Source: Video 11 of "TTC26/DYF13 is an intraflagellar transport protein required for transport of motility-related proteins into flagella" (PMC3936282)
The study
The authors investigate what the protein TTC26/DYF13 does in cilia and flagella, using mouse cells, zebrafish embryos and the single-celled green alga Chlamydomonas reinhardtii, which has a pair of flagella. Part of the work concerns intraflagellar transport (IFT), the process by which flagella are assembled and maintained.

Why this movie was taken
It is the control recording for a comparison with dyf13 mutant cells, which are shown in a separate movie. The cell is a living C. reinhardtii of the pf18 mutant strain, with a normal DYF13 gene, expressing IFT27-GFP. IFT27 is a component of IFT complex B; the grey-scale signal is GFP fluorescence, brighter where there is more tagged protein. Single panel, labelled 'Control' and 'IFT27-GFP'. Flagella were imaged by TIRF microscopy at 20 frames per second for 25 s (500 frames, 0.05 s apart); playback is real time. No clock or scale bar is visible in the frames supplied.

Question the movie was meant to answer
How is the IFT27-GFP signal distributed in the flagella of a control cell, and does it change over time, and if so how?

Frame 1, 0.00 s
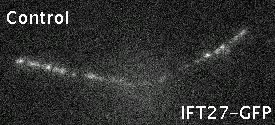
The cell holds its IFT27, a small Rab-like GTPase of IFT complex B, in discrete clusters along both flagella, which extend to either side of a cell body that is barely visible here. In each flagellum, nine doublet microtubules serve as tracks. From other work in Chlamydomonas, kinesin-2 pulls trains of IFT-A and IFT-B complexes to the tip, carrying cargo such as axonemal building blocks. The trains are remodelled there, and dynein-1b returns them to the base. In pf18 IFT27-GFP cells the two directions average about 2.1 and 3.0 µm/s (PMC5662288). This traffic continues in full-length flagella because their tips constantly turn over. The pf18 mutation removes the central pair and paralyses the flagella, so they can lie still against the glass while IFT still runs.

In this frame, IFT27-GFP forms several bright puncta and short streaks separated by dimmer stretches, as expected if the protein rides in trains rather than spreading evenly. One flagellum has a spot at its distal end, possibly trains turning around. Both are dim near the cell body, either because no large train has just entered or because the bases lie higher in the thin TIRF field. A single frame cannot tell moving trains from stalled ones, nor their direction; the following frames test that in a cell with normal DYF13.

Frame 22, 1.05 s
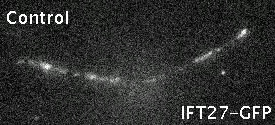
IFT runs in both directions in this cell within the first second. In the flagellum whose tip was dim, an outward train delivers IFT27 to the end: a distal streak advances, shortens against the tip and becomes a bright spot, while the stretch behind it empties. If these flagella are a typical 10 to 12 µm long, it moves at roughly 2.5 to 3 µm/s. In the other flagellum, a compact cluster near the base also shifts outward, at about 1.5 to 2 µm/s. Both fit kinesin-2.

This second flagellum also sends a train back. Its tip spot leaves the end from about 0.2 s and slides baseward at 2.5 to 3 µm/s, covering nearly a quarter of the flagellum by 1.05 s, as expected of dynein-1b. The bright patch now in the distal half is this train crossing IFT27 that stays in place there, probably together with an outward train. Another stationary patch lies just beyond the middle of the first flagellum, so some IFT27 is not moving.

The flagella barely move, so these shifts are transport rather than beating. The isolated spot off the axonemes is probably a drifting particle.

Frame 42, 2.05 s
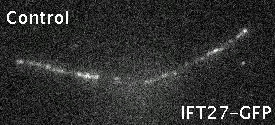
Trains travelling in opposite directions separate after crossing in the flagellum whose tip had emptied. The returning train continues baseward through the bright patch and reaches the region just beyond mid-flagellum by about 1.7 s, still at 2.5 to 3 µm/s (same assumed length). An outward train emerges on the other side and reaches the end by about 2.1 s, where IFT27 forms a compact spot. Its pace, about 2.5 µm/s, fits kinesin-2. Some IFT27 stays at the place where they crossed, so the patch was part moving trains and part stationary complexes.

At the other tip, the IFT27 spot tightens and then weakens slightly. A returning train leaves this distal region from about 1.5 s, passes an outward one and has come back almost a third of the length, at roughly 3 to 4 µm/s, consistent with dynein-1b. Near this flagellum's base, the dim string of IFT27 is now clearer because a fresh train has entered and moved outward.

Signal also stays near the same mid-flagellar positions on both sides while trains pass. Stalled complexes would explain this, although a stretch lying closer to the glass could add to it.

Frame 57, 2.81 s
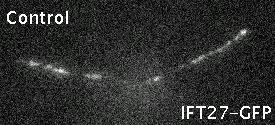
A new IFT train sets out from the base in this interval. In the flagellum that carried the dim basal string, IFT27 gathers into one compact spot near the base, hesitates for one or two tenths of a second, then runs outward at 2 to 2.5 µm/s (same assumed length). That pace fits kinesin-2. The hesitation could be a train finishing assembly, or one just rising into view. At that flagellum's tip, a short streak condenses into a bright spot, probably trains arriving faster than complexes leave, while returning trains slip back through its distal half.

In the other flagellum, the large cluster just short of mid-flagellum splits. Its leading part travels outward at a similar speed and opens a gap, while signal persists behind it. So the apparently stationary signal noted earlier hid moving trains, although some IFT27 stays at that place. This tip dims from about 2.3 s because a train leaves it: the IFT27 now just short of the end is on its way back, at roughly 3 µm/s, as expected of dynein-1b.

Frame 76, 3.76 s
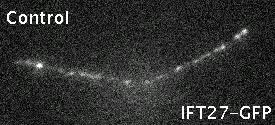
The cell's clearest crossing of opposing trains so far happens here. In the flagellum whose mid-flagellar cluster had split, the train that left the tip at about 2.3 s meets the outward train, merges with it briefly at about 3.2 to 3.3 s and separates. The brighter train moves on tipward. The dimmer one keeps going baseward at about 3.5 to 4 µm/s (same assumed length) and is near mid-flagellum now. Because the baseward train can be traced on both sides of the meeting, this is a kinesin-2-driven and a dynein-1b-driven train passing each other, not one cluster breaking apart. The outward train first creeps at about 1 µm/s, then runs at roughly 2.5 µm/s, ending as a compact IFT27 spot short of the tip.

In the other flagellum, the train that left the base continues outward at 2 to 2.5 µm/s and also crosses two returning trains, at about 3.4 and 3.8 s, without stopping. At this tip the streak resolves into two spots. The inner one has just begun to move baseward, so it is probably a departing train.

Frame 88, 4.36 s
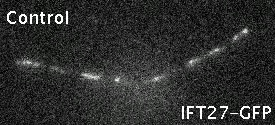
The cell delivers one large IFT train to a flagellar tip, where the train loosens. The compact spot left short of the end in the last interval runs outward at about 2 µm/s (same assumed length), a kinesin-2 pace. As it nears the end, its IFT27 dims and stretches into a trailing streak. This fits a train breaking up, though overlap with departing complexes could look similar. Behind it, a train near the base follows outward, speeding up slightly. The cluster just short of mid-flagellum barely shifts but becomes brighter as the train returning from the last crossing runs back into it; the rest of its IFT27 stays in place.

In the other flagellum, the inner of the two distal spots leaves as a retrograde train. It slips baseward at roughly 3.5 to 4 µm/s, fitting dynein-1b, and has come back about a third of the length, while the outer spot stays at the tip. The train that left this base earlier runs outward to nearly mid-flagellum. IFT27 also gathers near the base and edges outward, so entry continues in both flagella.

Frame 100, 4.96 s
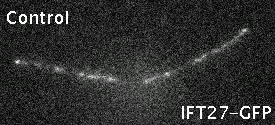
Both flagella keep loading outward trains from the base, and these pass returning ones on the way. In each, a compact basal train moves about 1 µm in half a second (same assumed length), again the kinesin-2 pace. One reaches the rear of the persistent cluster just short of mid-flagellum and there meets a dim train heading for the base at about 4.8 s. In the other flagellum, the basal train follows a brighter train ahead, and fresh IFT27 appears behind it. That brighter train meets the train that left the tip earlier, at about 4.8 to 4.9 s just beyond mid-flagellum; the returning one then carries on baseward at 3.5 to 4 µm/s. The brief brightening and stretching there is therefore overlap rather than a train loosening.

The tips differ. One draws its trailing streak into a compact terminal spot, so the earlier loosening looks more like a long train, or several, arriving than a train breaking up for return. At the other, IFT27 condenses by about 4.7 s, then dims and spreads baseward until a thin, nearly continuous line fills the distal half. This is probably the tip pool leaving on small dynein-1b trains that overlap outward ones.

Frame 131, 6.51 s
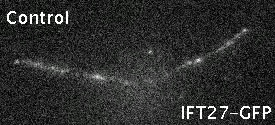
Each flagellum still carries several trains at once, in both directions. In the flagellum with the thin distal line, a compact IFT27 spot advances from the base to mid-flagellum at about 2 µm/s (same assumed length), a kinesin-2 pace. Ahead of it, another train brightens to a peak at about 5.5 s, then dims and lengthens toward the tip, either loosening or overlapping returning trains. The basal train reaches IFT27 at mid-flagellum by about 6.1 s and slows to little more than 1 µm/s for half a second, while the base behind it empties because no large train enters.

Return traffic is plain here. In the same flagellum a train leaves the tip at about 6.0 s and runs back at roughly 4 µm/s, and another moves through the proximal quarter to the base between 5.7 and 6.4 s. In the other flagellum, the bright tip spot weakens by about 5.7 s and IFT27 spreads through the distal half. Nearer its base, a returning train emerges from the persistent cluster at about 5.6 s and reaches the base by 6.4 s at about 3 µm/s, as expected of dynein-1b. An outward train leaves this flagellum's middle at about 4.9 s and has run roughly a quarter of the length by 6.5 s.

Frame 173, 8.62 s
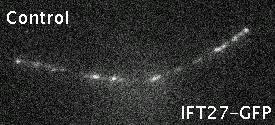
Trains enter both flagella again after the lull, and several now follow one another outward on the same axoneme. In the flagellum whose base had emptied, IFT27 reappears there by about 7.2 s. A second basal train gathers by 8.3 s and has moved outward as a compact cluster by 8.6 s. Farther out, two trains leave the mid-flagellar region from about 7.0 and 7.4 s and run in succession toward the tip, at 2 to 2.5 µm/s (same assumed length), so the train that had slowed there was not permanently stalled. Earlier, two distal spots join into a bright tip streak, which stays loaded, probably because arrivals roughly match departures.

In the other flagellum, a basal train moves outward from about 7.1 s at a similar pace, with another behind it. The outward train already beyond mid-flagellum reaches the end by about 8.0 s, so IFT27 re-accumulates at that tip. Short stretches of returning trains show between these: one slips back across mid-flagellum at about 7.1 to 7.5 s, and another crosses an outward train at 8.0 s. In the first flagellum, the train that left the tip at 6.0 s passes an outward one at about 7.0 s. Dynein-1b traffic therefore runs against the dense outward flow.

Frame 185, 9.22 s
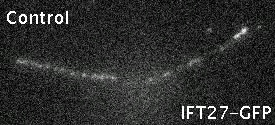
Train entry continues at both bases, while IFT27 collects at one tip and spreads along the other flagellum. In the flagellum with the loaded tip, the basal train advances steadily at about 2 µm/s (same assumed length). Farther out, two trains arrive at the end in quick succession, so the tip streak becomes a short, bright distal cluster: complexes arrive faster than they leave. Between these, a returning train separates from an outward one about three-quarters of the way out at 8.6 s. It runs baseward at roughly 4 µm/s, reaching mid-flagellum by 9.2 s, which fits dynein-1b meeting and passing kinesin-2 traffic.

In the other flagellum, the leading train moves outward at about 2 µm/s and loses contrast with those behind. Its tip weakens. A distal patch brightens at about 9.0 s as an outward train reaches IFT27 that stays in place there, then fades as the train moves on. The resulting thin, nearly continuous line probably reflects small returning trains among outward ones, although a slight change in TIRF depth could also dim it.

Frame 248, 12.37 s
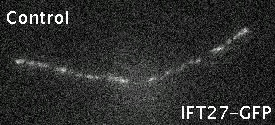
Both flagella show dense two-way IFT in this interval. Along the flagellum with the loaded tip, two outward trains follow each other. They leave the proximal third between about 9.7 and 10.5 s, and from 10.8 to 11.8 s the leading one runs from mid-flagellum as a compact IFT27 spot at about 2 µm/s (same assumed length). Against them, at least three trains come back from this tip, passing into the shaft at about 10.1, 10.7 and 11.5 s, at roughly 3 to 4 µm/s, as dynein-1b would drive them. The tip stays bright until about 10.8 s and dims as these trains leave. The bright streak short of the end at 12.4 s is the second outward train crossing the third returning one.

In the other flagellum, the thin line breaks into discrete trains by 9.7 s, so IFT had not stopped. A train returning from its distal part meets two outward trains between 10.2 and 10.4 s and carries on to the base by about 12.7 s. IFT27 then persists beyond mid-flagellum where they met, as a patch that hardly shifts while trains pass it, probably stalled complexes. A new basal train appears by 10.8 s and moves outward near 2 µm/s, and IFT27 gathers at the base again by 12.4 s.

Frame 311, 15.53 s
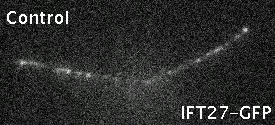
The strongest return train of the recording so far leaves a tip here. In the flagellum whose tip had dimmed, IFT27 gathers into a long, bright streak just short of the end by 13.9 s. Much of it then detaches and runs baseward at roughly 3.5 to 4 µm/s (same assumed length), nearing mid-flagellum by 14.8 s and leaving a compact terminal spot. This fits dynein-1b carrying off remodelled complexes. A basal train travels outward from 12.4 s at close to 2 µm/s. At about 13.8 s it crosses the returning train that left this tip at about 11.4 s, which then continues almost to the base. Another small train enters at about 13.7 s.

In the other flagellum, a compact train runs from mid-flagellum at about 13.0 s to near the tip by 15.5 s at about 2 µm/s, crossing a returning one just short of the end at 15.1 s. Nearer the base, trains leave the basal cluster one behind another. The leading one slows after 14.2 s and almost halts just short of mid-flagellum from about 15.0 s, while the follower closes on it at about 1.5 to 2 µm/s, so trains can pause. No train has entered here since about 13.0 s, and this base is nearly empty by 15.5 s.

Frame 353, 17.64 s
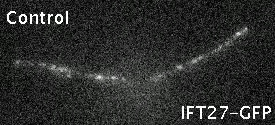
Train entry resumes at the base that had emptied. A train is visible there by about 16.0 s and moves outward steadily until 17.6 s, near 2 µm/s (same assumed length), with dimmer IFT27 behind it. In the flagellum with the compact terminal spot, IFT27 gathers at the base from about 15.6 s and stays there until about 16.2 s while a small returning train comes in. It then runs to the proximal third by 17.6 s, also near 2 µm/s, consistent with kinesin-2.

The train that had halted near the middle of the first flagellum moves again. Its follower reaches it at about 15.9 s, and from 16.2 s the IFT27 travels on together at about 2 µm/s. It brightens as it runs into the patch beyond mid-flagellum at 16.7 s, passes through, and is emerging on the tipward side by 17.6 s. The halt of about a second was therefore a real pause. The patch itself keeps IFT27 in place, so it probably includes stalled complexes. Its tip dims early and stays weak because no large train has yet arrived.

The opposite tip weakens by 16.9 s and refills by 17.4 s, when an outward train that had passed mid-flagellum at about 15 s reaches it.

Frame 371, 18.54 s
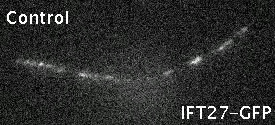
Both flagella keep carrying outward trains, and the one that ran through the patch beyond mid-flagellum now moves clear of it. This compact IFT27 spot travels tipward at about 1.5 µm/s (same assumed length), while the patch behind it thins. The proximal train behind advances steadily near 2 µm/s; both fit kinesin-2. IFT27 at the patch's rear stays in place and fades, perhaps stalled complexes dispersing. The tip is only faintly loaded from about 17.9 s, before the new train arrives.

In the other flagellum, a train runs outward at about 2 µm/s and reaches IFT27 that persists at mid-flagellum. By 18.2 s it is brighter, probably through overlap. At about 18.0 s it crosses a returning train, which then slips toward the base at roughly 3 µm/s and meets a small outward train in the proximal quarter by 18.5 s. That fits dynein-1b. This tip loses IFT27 late because a train leaves it: from about 18.2 s the distal signal moves baseward at 2.5 to 3 µm/s.

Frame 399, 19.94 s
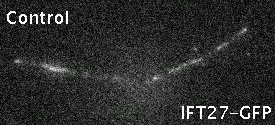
Both flagella keep sending IFT trains outward, and one train can be followed almost continuously. In the flagellum whose patch a train had crossed, the proximal train passes mid-flagellum at a steady pace near 2 µm/s (same assumed length), consistent with kinesin-2. Its IFT27 brightens to a compact peak around 19.4 s as it reaches the persistent patch beyond mid-flagellum. By 19.9 s it forms one long streak reaching both tipward and baseward, probably the train overlapping IFT27 that stays in place on either side. Ahead, the earlier train reaches the end, refilling the tip by 19.5 to 19.7 s, while the proximal flagellum dims.

In the other flagellum, the bright train does not stop. It dims and blends into a nearly continuous distal line by 19.0 s as the train returning from the tip crosses it at about 19.1 s, then advances beyond as a separate cluster by 19.7 s. A second returning train, seen earlier in the proximal half, reaches the base by about 19.2 s. A fresh basal cluster forms by 19.9 s, where an entering train meets another coming back. The tip regains some IFT27 by 19.8 s, so the loss noted earlier was brief.

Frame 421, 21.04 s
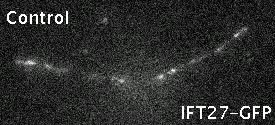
The long streak of overlapping IFT27 now resolves. Its brightest part is the outward train, which compacts by 20.3 s and runs to just short of the tip at about 2 µm/s (same assumed length), consistent with kinesin-2. The dimmer clusters left behind it lie mostly at places where IFT27 also persisted before the train came, so the streak's baseward extension was largely stationary IFT27 rather than a dynein-1b-driven train leaving a crossing. At this base, a new train gathers by about 20.5 s, creeps, then moves off faster near 21.0 s.

In the other flagellum, the fresh basal cluster was a train entering: it moves outward at 1.5 to 2 µm/s with a second train behind. The bright train that had crossed mid-flagellum at 18.5 s advances to just behind the tip at a similar pace, so one train has now been followed nearly from base to tip in about five seconds. Returning IFT27 is fainter here; a short stretch slips baseward in the proximal third at about 20.4 to 20.6 s and is soon lost among the outward trains.

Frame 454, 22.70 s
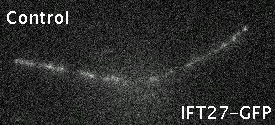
IFT stays continuous in both flagella. In the flagellum where a basal train had just set off, that train stays traceable to the current frame as a compact IFT27 cluster running outward at a steady 1.5 to 2 µm/s (same assumed length), consistent with kinesin-2. Small trains enter behind it from about 22.1 s. Ahead, the bright distal train reaches the end: the tip fills until about 22.0 s, then loses about a third of its IFT27 as the signal spreads back. Between the two, a returning train slips from about three-quarters of the way out at 21.4 s to near mid-flagellum by 22.7 s, at 2.5 to 3 µm/s, as expected of dynein-1b.

In the other flagellum, the distal train reaches the tip by about 21.6 s, then the tip weakens strongly. Near the base, the second entering train crosses a returning one at about 21.0 s, which is back at the base by 21.6 s. The two basal trains lose contrast on the way out, although the leading one probably reappears near mid-flagellum by 22.1 s. The next distal cluster advances at about 1.5 to 2 µm/s and spreads, leaving a thin, nearly continuous line. IFT27 gathers again at this base by 22.4 s and has begun to edge outward, so it is probably a fresh train.

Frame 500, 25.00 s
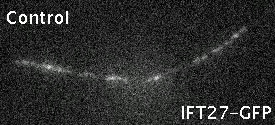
The cell ends the recording with IFT still running in both flagella. The basal IFT27 noted at 22.7 s was a train setting out: it moves outward and reaches about mid-flagellum by 25.0 s, near 2 µm/s (same assumed length). Another train gathers at that base from about 24.2 s, brightens and edges outward at a little under 1.5 µm/s. The distal IFT27 condenses toward the tip by 23.3 s. From about 23.7 s part of it moves back at 2 to 3 µm/s, probably a dynein-1b-driven train, and the tip weakens.

In the other flagellum, the compact train advances steadily at about 1.8 µm/s, again consistent with kinesin-2, and enters the brighter distal IFT27. A proximal cluster stays put from about 23.3 s to the end. Small trains that entered after 22 s run up to it and are not seen to emerge, so IFT27 has probably stalled there, although a later, dim train does move outward ahead of it.

Over 25 s, this control moves IFT27 in discrete trains both ways: bright ones outward, and dimmer, faster ones back toward the base. Some IFT27 stays in place for seconds, and both tip pools rise and fall.

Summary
This cell keeps intraflagellar transport (IFT) running in both directions in two paralysed, apparently full-length flagella. From other work, kinesin-2 carries IFT trains along the axonemal doublets to the tip, where they split and mix (PMC5662288), and dynein-1b returns them. This traffic supplies and maintains the flagellum. IFT27-GFP rides in discrete clusters, and within the first second some move outward while one leaves a tip for the base. New trains leave the bases repeatedly, for example at about 2.4, 3.9, 7.1, 8.3, 10.5, 15.8 and 20.5 s. Most outward trains travel at about 1.5–2.5 µm/s, if the flagella are 10–12 µm long; one can be followed nearly from base to tip between about 16 and 21 s. Returning trains are usually dimmer and faster, roughly 2.5–4 µm/s. They recur throughout, for example from 0.2, 2.3, 3.6, 5.6, 8.6, 11.4, 13.9 and 18.2 s. Opposing trains cross and mostly keep going. Some IFT27 also stays at fixed places for seconds. Each tip gains IFT27 when trains arrive and loses it when returning trains leave. Traffic continues at 25 s.

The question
In this control cell, IFT27-GFP lies in discrete puncta and streaks along both flagella, with variable pools at the tips. The distribution changes continually because trains move toward the tip and back, while the flagella stay almost still. The movie answers this clearly for both directions. For outward movement, follow the trains at 10.8–11.8, 18.5–19.5 and 22.7–25.0 s. For return, follow the train leaving a tip at 13.9–14.8 s and the crossings near 3.3, 12.4 and 13.8 s. A minority of the signal is stationary. Absolute speeds are approximate without a scale bar, and dim trains are lost where traffic is dense. One control cell cannot show what DYF13 does; that needs the mutant recording.

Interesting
1. The two tips load and empty without obvious coordination (at 9.22 s one is bright, the other weaker), and individual arrivals and departures explain several of the changes, such as the filling by 17.4 s and the losses at 0.2 and 13.9 s. A streak that gathers for about half a second before leaving at 13.9 s suggests that complexes wait for remodelling. I am confident of the fluctuation, less of the waiting step. Photobleaching all but one incoming train would measure residence and departure.

2. IFT27 sometimes stays in place: one train halts just short of mid-flagellum at about 15–16 s and then moves on with its follower, and a proximal cluster stays from 23.3 s to the end. In pf18 cells, rare pauses have been linked to adhesion of train cargo to the glass (PMC3679542). Collisions are less likely, because opposing trains are sorted onto different tubules of a doublet (PMC11770126), and crossings here mostly cause no halt. Patches that persist for many seconds could partly reflect flagellum lying closer to the glass. Confidence in the pause is fairly high, in its cause low. A uniform membrane marker and a change of surface adhesion would test it.

3. The bases do not load in step. One goes without a new train from about 13.0 to 15.8 s while the other admits one at about 13.7 s, and over the movie their signals show no correlation beyond chance. Each base may release trains by its own local queue, but 25 s in one cell could miss weak coupling. Confidence is moderate to low. Cross-correlating entry times across many cells would test it.

